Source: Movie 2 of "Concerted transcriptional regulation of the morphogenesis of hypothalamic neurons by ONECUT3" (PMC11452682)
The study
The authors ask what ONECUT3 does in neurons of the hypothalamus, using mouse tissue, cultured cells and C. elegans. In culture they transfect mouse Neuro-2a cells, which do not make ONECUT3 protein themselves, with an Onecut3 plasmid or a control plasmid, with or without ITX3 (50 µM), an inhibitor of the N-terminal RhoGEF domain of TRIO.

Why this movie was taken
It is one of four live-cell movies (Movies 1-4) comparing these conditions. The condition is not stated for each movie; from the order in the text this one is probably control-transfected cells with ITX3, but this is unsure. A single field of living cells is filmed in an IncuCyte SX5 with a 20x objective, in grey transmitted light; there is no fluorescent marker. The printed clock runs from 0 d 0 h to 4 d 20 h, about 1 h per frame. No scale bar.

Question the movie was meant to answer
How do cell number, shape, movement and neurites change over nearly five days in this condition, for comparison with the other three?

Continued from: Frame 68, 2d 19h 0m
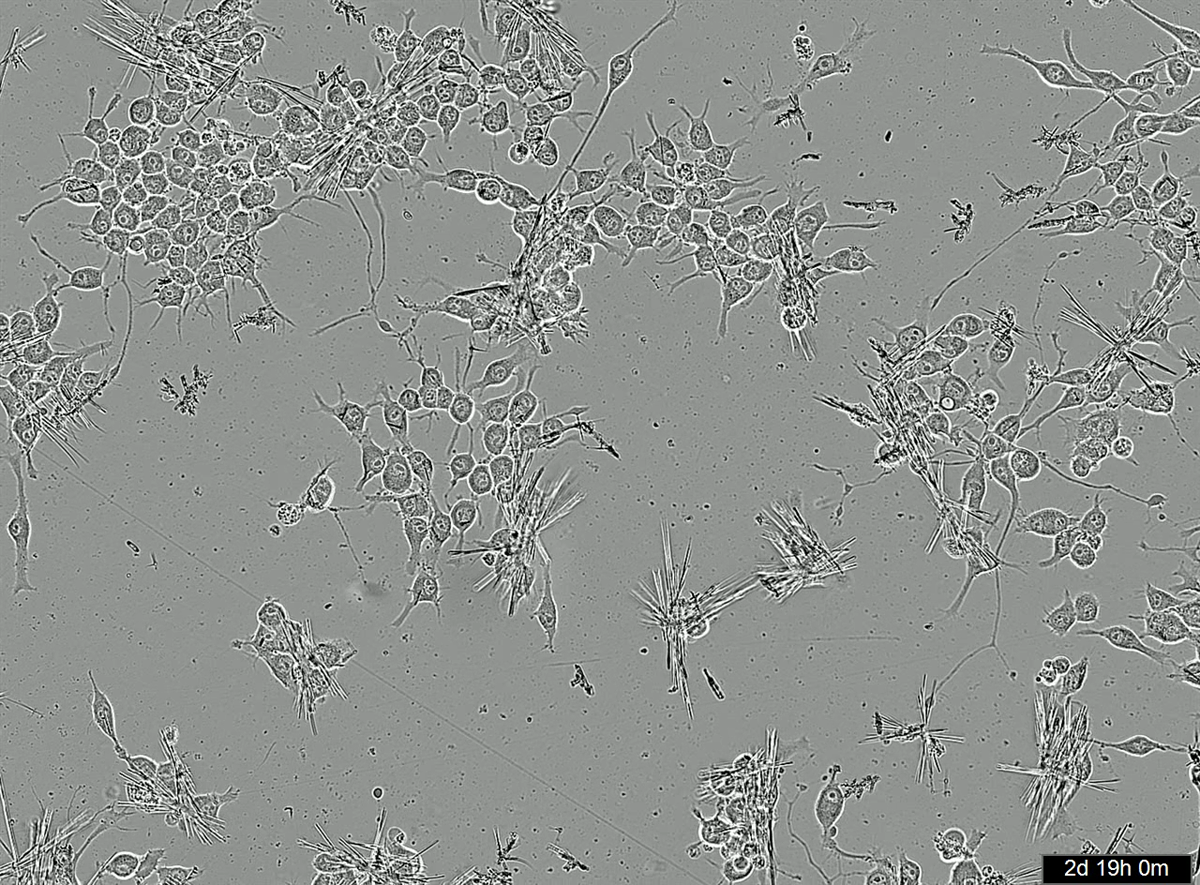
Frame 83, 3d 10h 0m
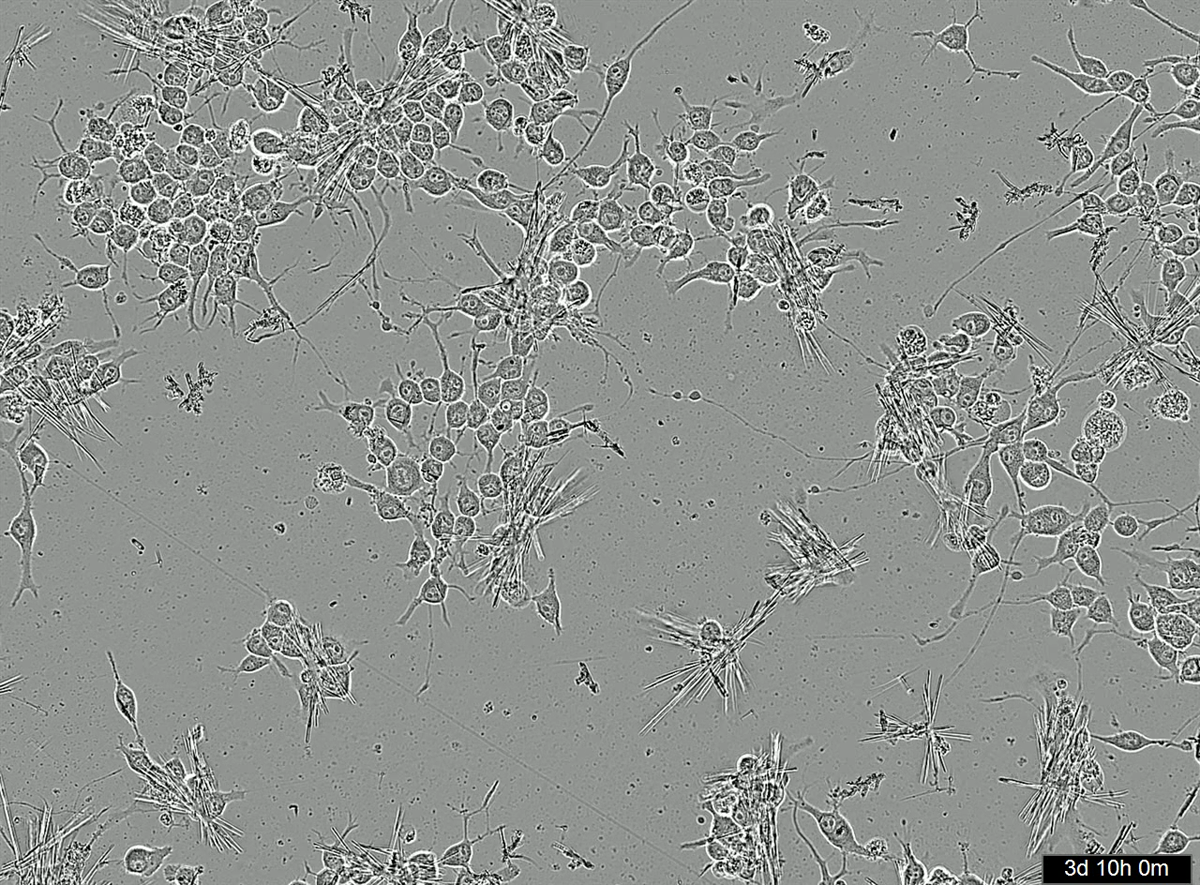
The Neuro-2a culture now makes more neurite bridges while dead cells accumulate. From the right-hand cluster, a thin neurite with bead-like swellings extends about eight cell diameters across bare substrate. Another leaves the upper-left island's lower corner by about 3 d 2 h and reaches the group below by about 3 d 5 h. The earlier paired processes persist, but the link to the left group is gone. The beads may be moving cargo or early degeneration.

Cycling continues: a neurite-bearing cell at upper right rounds at 3 d 0 h, probably divides, and a likely daughter moves away to become multipolar by 3 d 10 h.

The left-of-centre cell is granular by 3 d 5 h, balloons, then collapses, suggesting membrane failure. Granular bodies multiply in the upper-left and right-hand clusters; crowding, nutrient depletion or drug toxicity could contribute.

A loose needle pivots around a neurite swelling for hours, showing that neurites can hold crystals.

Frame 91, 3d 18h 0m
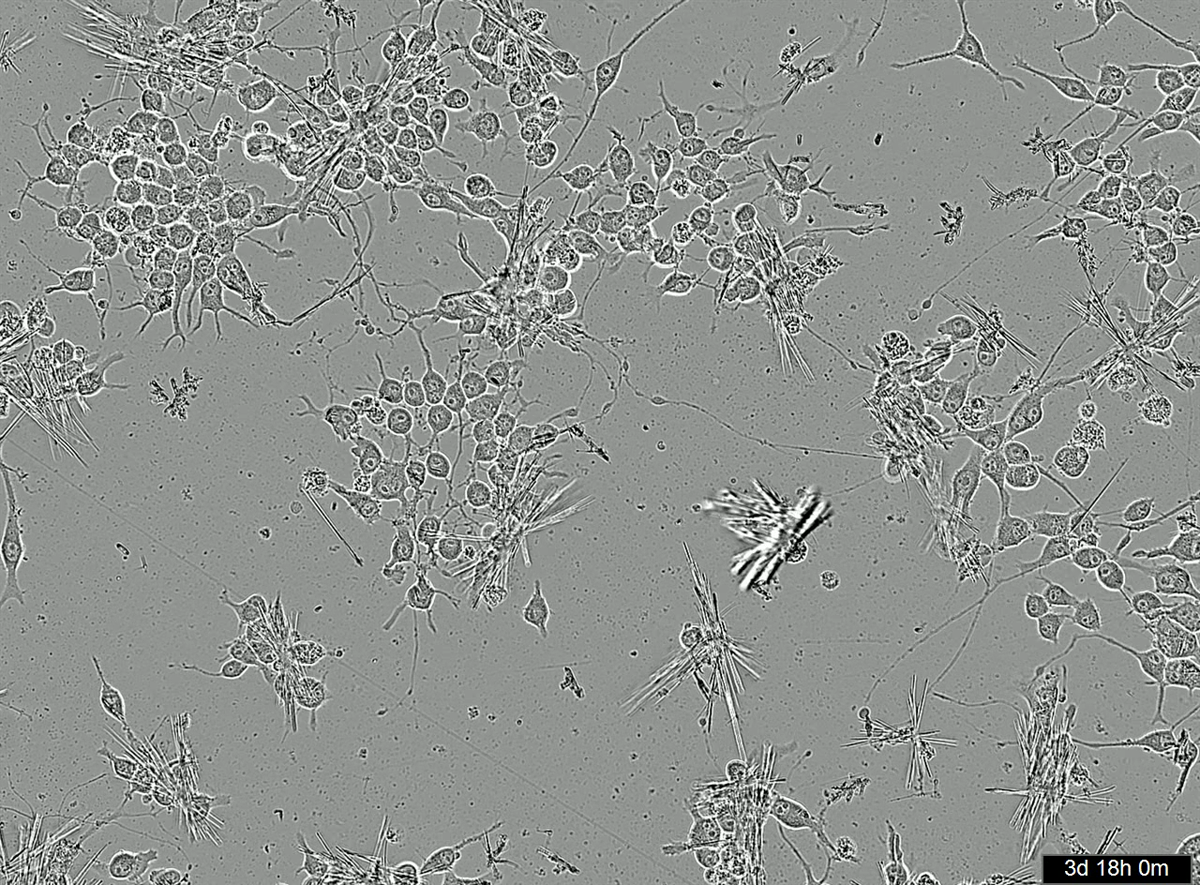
The Neuro-2a cells keep lengthening and connecting their neurites. The beaded neurite from the right-hand cluster reaches fine processes descending from the central island by about 3 d 17–18 h. Its two swellings merge into one, separate and merge again while the tip advances; this favours mobile cargo or cytoplasm over the early degeneration I raised before. Another neurite from that cluster grows toward the needle star below. At upper right, the multipolar cell consolidates into three longer arms, probably by stabilising microtubules in some processes while others retract.

Division probably continues: a large oval cell in the right-hand cluster is round at 3 d 13 h, and smaller cells occupy its place an hour later.

Granular bodies persist among living cells. The needle sheaf right of centre lifts and pivots from about 3 d 13 h, then separates from its neighbour by 3 d 17 h, leaving granular round cells nearby. Loss of adhesion by dying cells could have released it, but crystal movement could also have injured them.

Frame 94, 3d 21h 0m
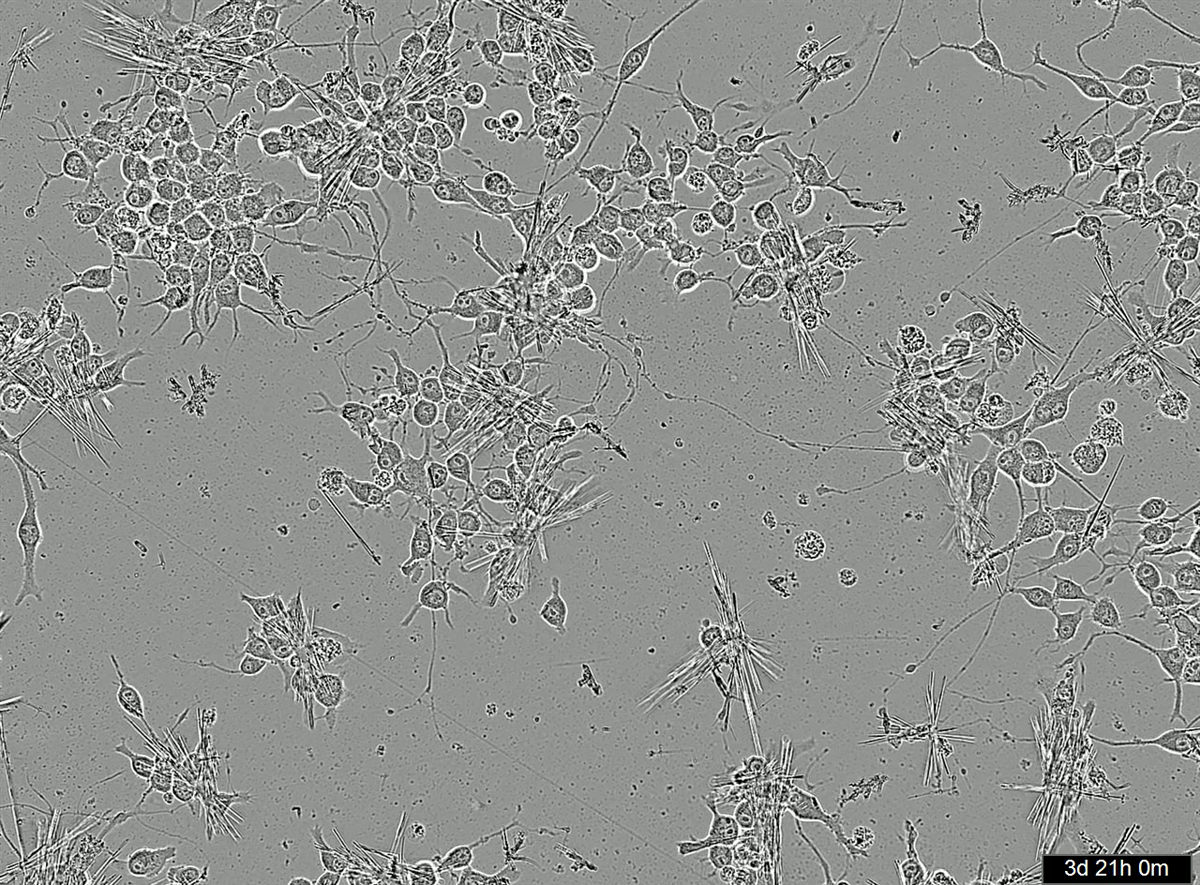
The Neuro-2a network keeps its neurite bridges while some cells die beside it. A short-spiked cell between the upper cell groups is still spread at 3 d 20 h, then collapses into a blebbing cluster within an hour, probably apoptosis, in which actomyosin contraction drives blebbing. Below it, a neighbour that was already round when this interval began stays round and undivided, keeping one process to the next cell. Mitosis normally ends within an hour or so, so this is more likely weak adhesion or poor health than a cell about to divide.

The freed needle sheaf drifts across the long beaded neurite by 3 d 19 h and lands on the central lower group by 3 d 20 h. The neurite stays intact, so the sheaf probably floated above it. Granular, probably dead cells remain where it had been. This again shows that settling from the medium can add sheaves to cells, so traction and growth need not explain every gain. The covered cells can no longer be scored.

The bridge's swellings become smaller by 3 d 21 h without a break, again favouring mobile contents over degeneration.

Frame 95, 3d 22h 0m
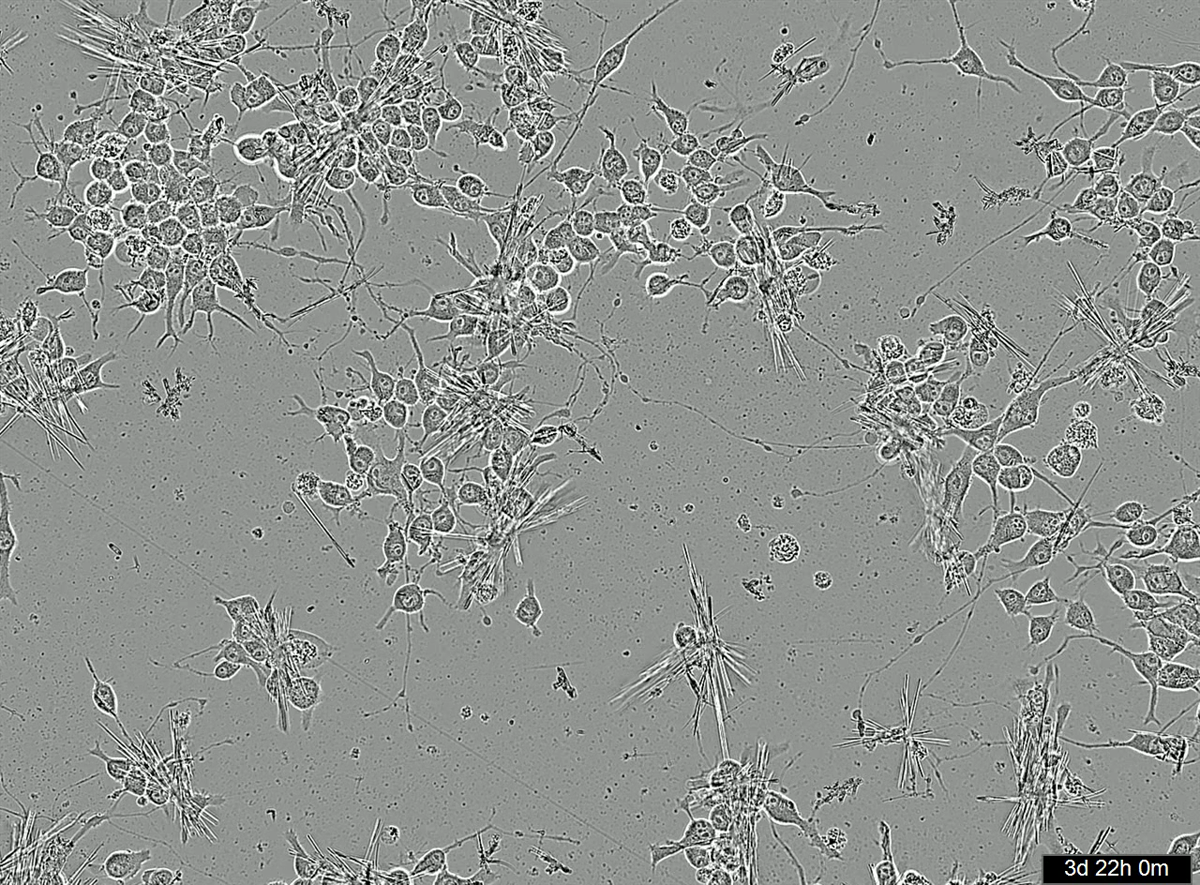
The Neuro-2a cell that I called probably apoptotic leaves a mixed picture: where the blebbing cluster lay between the upper groups, a spread, spiky cell body now occupies the spot with a dense granular lump at one end. The cell may have partly respread, since myosin contraction can briefly detach membrane from the cortex and rebuilt actin can restore adhesion. Alternatively, a neighbour may have moved in beside its remains. The lump means that death is not ruled out. The round cell below is still undivided, so mitosis stays unlikely there.

Neurites keep being remodelled. A process from the lower edge of the upper-left island advances by somewhat less than a cell diameter, while a beaded side branch beneath the neurite crossing withdraws. The long bridge stays intact. Probably only branches with adhesion or microtubule support are kept.

Death has not stopped: a granular cell in that island now carries a clear blister, suggesting membrane failure. The relocated sheaf stays on the lower group.

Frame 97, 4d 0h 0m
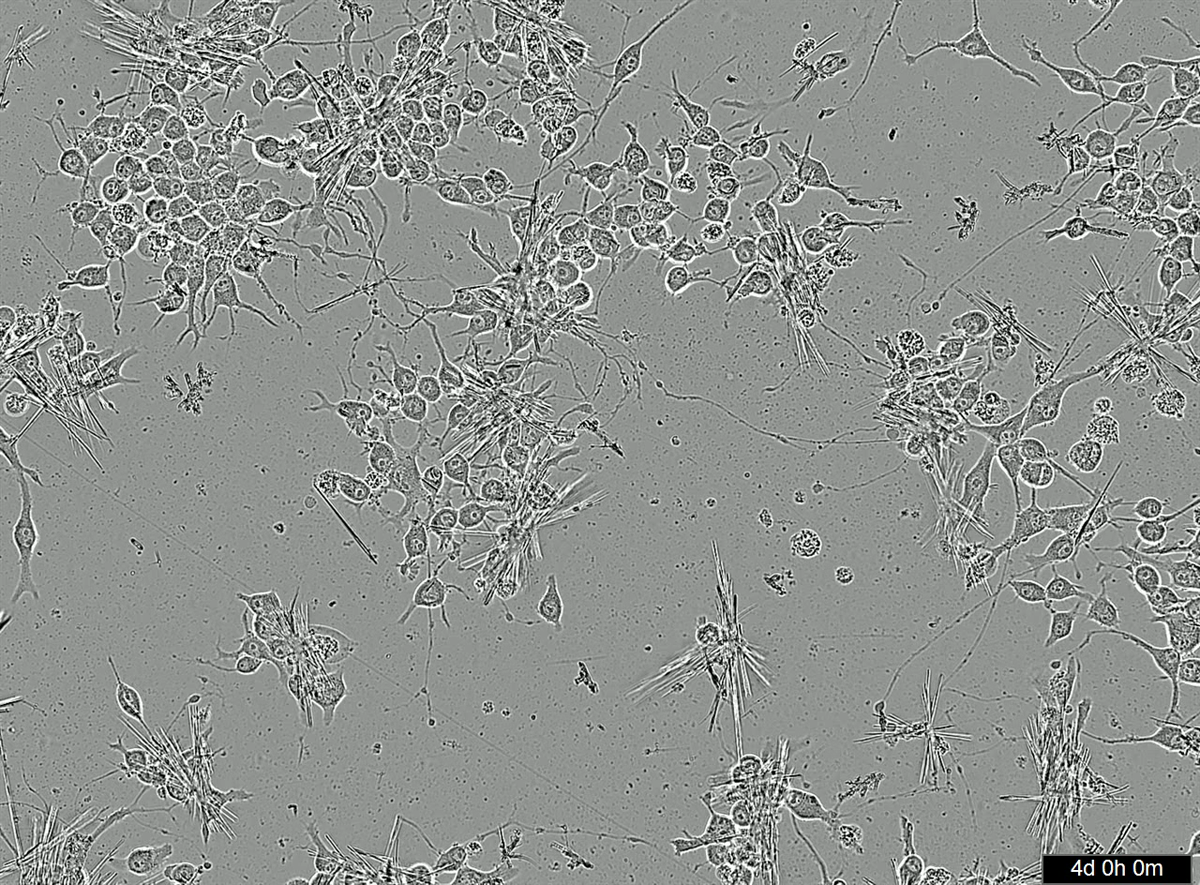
The Neuro-2a cells are now losing as well as holding contacts. The cell body between the upper groups draws in again by 3 d 23 h and is a compact, mostly granular mass at 4 d 0 h, so any respreading was brief and death is the likelier outcome. Repeated myosin-driven contraction while adhesion fails would produce this. Its rounded neighbour is still undivided and now looks coarse, which makes mitosis less likely still.

The long beaded bridge lets go of the central island: at 3 d 23 h its tip still meets the island's processes, and at 4 d 0 h it ends in a bright swelling about half a cell diameter short of them, with the shaft intact. Lost tip adhesion, with tension drawing the neurite back, would explain this better than fragmentation.

Other cells still remodel. A round cell on the lower-left clump spreads into pointed feet, and a swelling on the neurite leaving the upper-left island moves outward by about half a cell diameter, then stops, consistent with mobile contents. Actin-based spreading therefore persists beside the death.

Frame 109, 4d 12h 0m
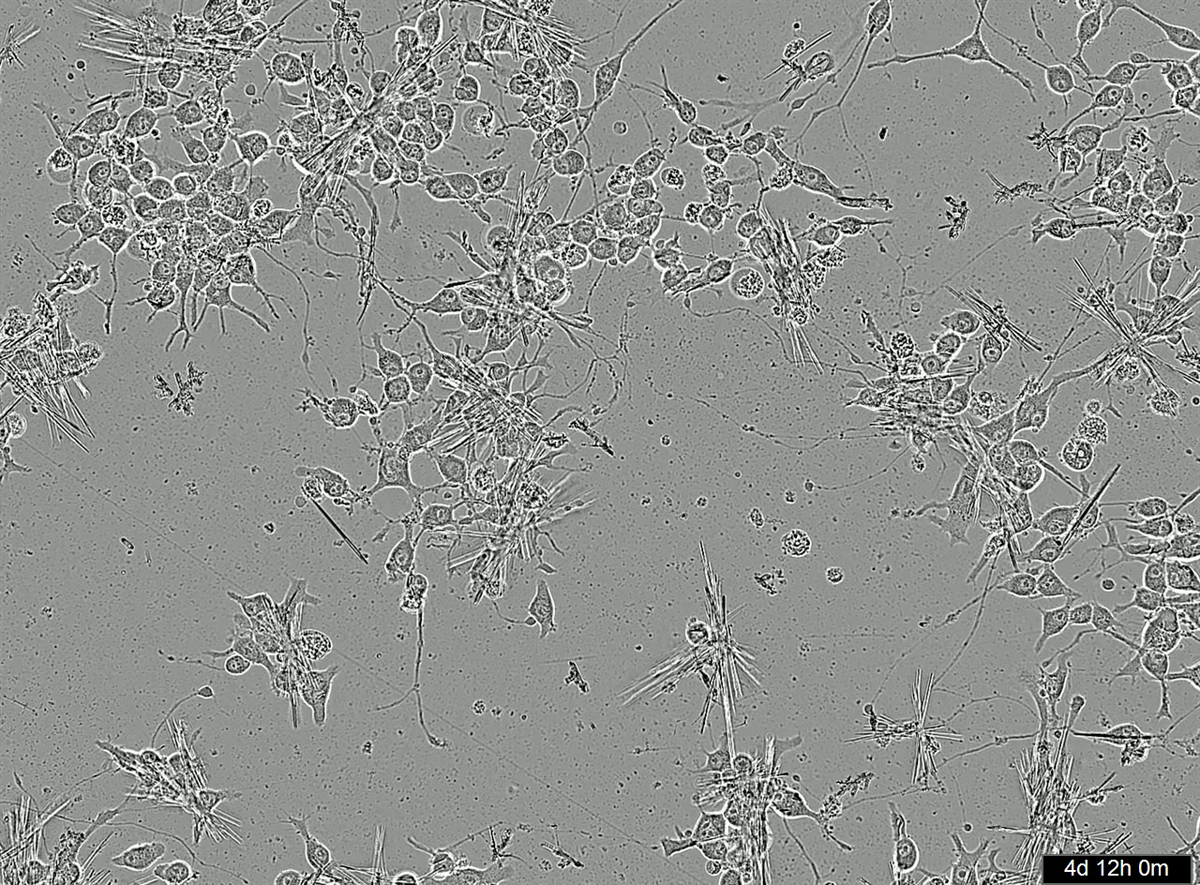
The Neuro-2a cells now lose bodies and contacts while the surviving neurites consolidate. Below the upper-left island, separate processes draw together by about 4 d 6 h and remain as one thick strand, probably through mutual adhesion and tension, though needles caught in the strand complicate this reading. Beside it, a neurite ending in a swelling stalls from 4 d 6 h, then probes onward with a thin tip.

At the top right, a cell body appears along a process that previously lay empty, and its far end now forks. This suggests the soma was pulled after its neurite, so motility persists.

Loss is widespread. Granular material gathers at the base of the long process beneath the central island, yet the process remains and its upper shaft thickens, so its own cell may be alive beside a dead one. The far-left spindle cell shortens by 4 d 8 h, rounds and is gone, so it detached or left the field. Ballooned cells appear in the upper clusters.

The long beaded bridge keeps its course and most of its contrast, but weak stretches appear along it from about 4 d 5 h. Local thinning, and perhaps early degeneration, follows the loss of its contact.

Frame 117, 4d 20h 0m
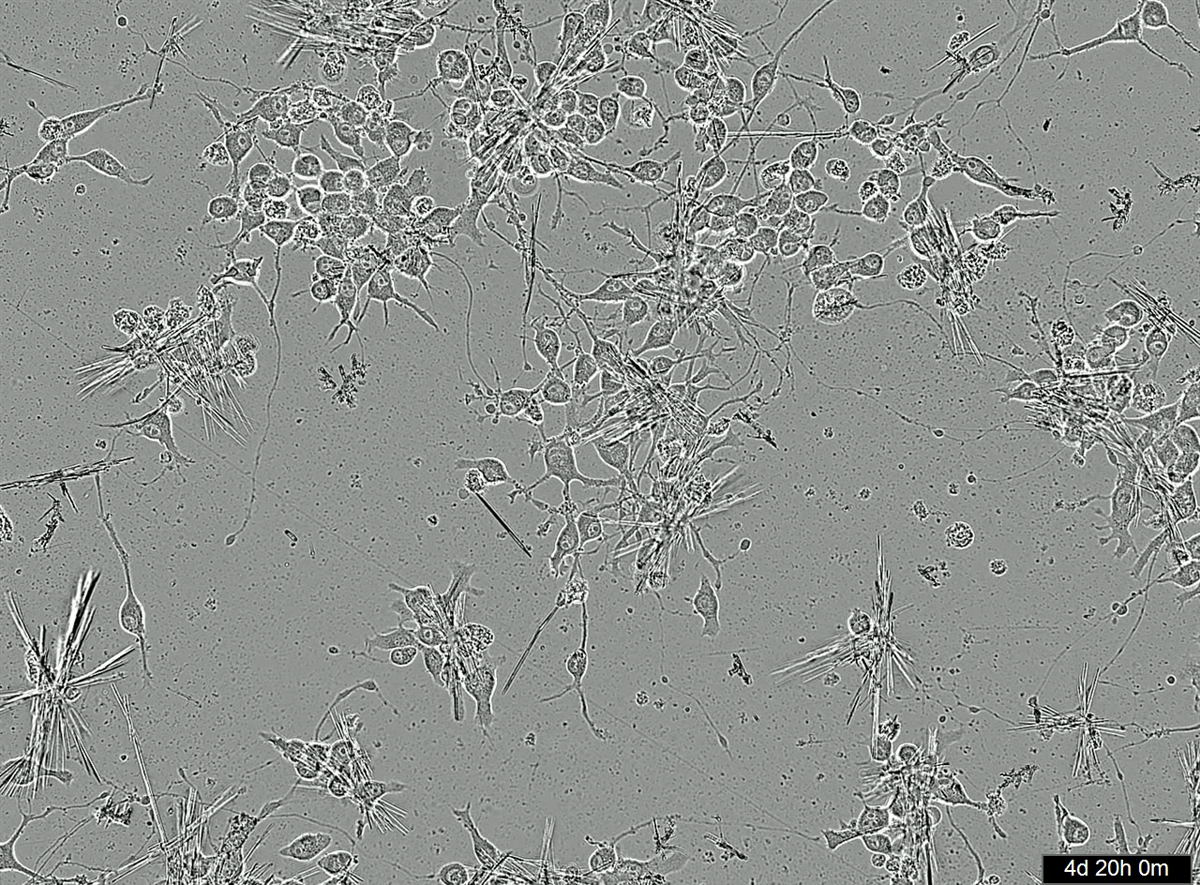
The Neuro-2a cells are still driving neurite growth and process-led movement on the last day. From the lower-left edge of the upper-left island, a short process grows into a thin neurite with a swollen tip, gaining about seven cell diameters between 4 d 14 h and 4 d 20 h and slowing in the last hour. At about one cell diameter per hour this matches the day-2 surge, so growth machinery probably remains intact. The nearby neurite that had stalled reaches the cell below by about 4 d 13 h, then persists as a smooth arc, its swelling gone, suggesting stabilisation by adhesion.

Beneath the central island, a cell body moves about two cell diameters down its long process from 4 d 14 h to 4 d 20 h, leaving granular material behind at the base. Actomyosin and microtubules probably pulled its soma forward, and the granular material is likely a dead neighbour or shed debris.

Death continues: another cell in the upper chain becomes large and granular. The thick strand below the island now looks largely like needles, weakening my neurite-bundling account. Cells newly seen at left entered through a field shift, so they are not proliferation. The dissolved ITX3 dose remains uncertain, but outgrowth clearly persists.

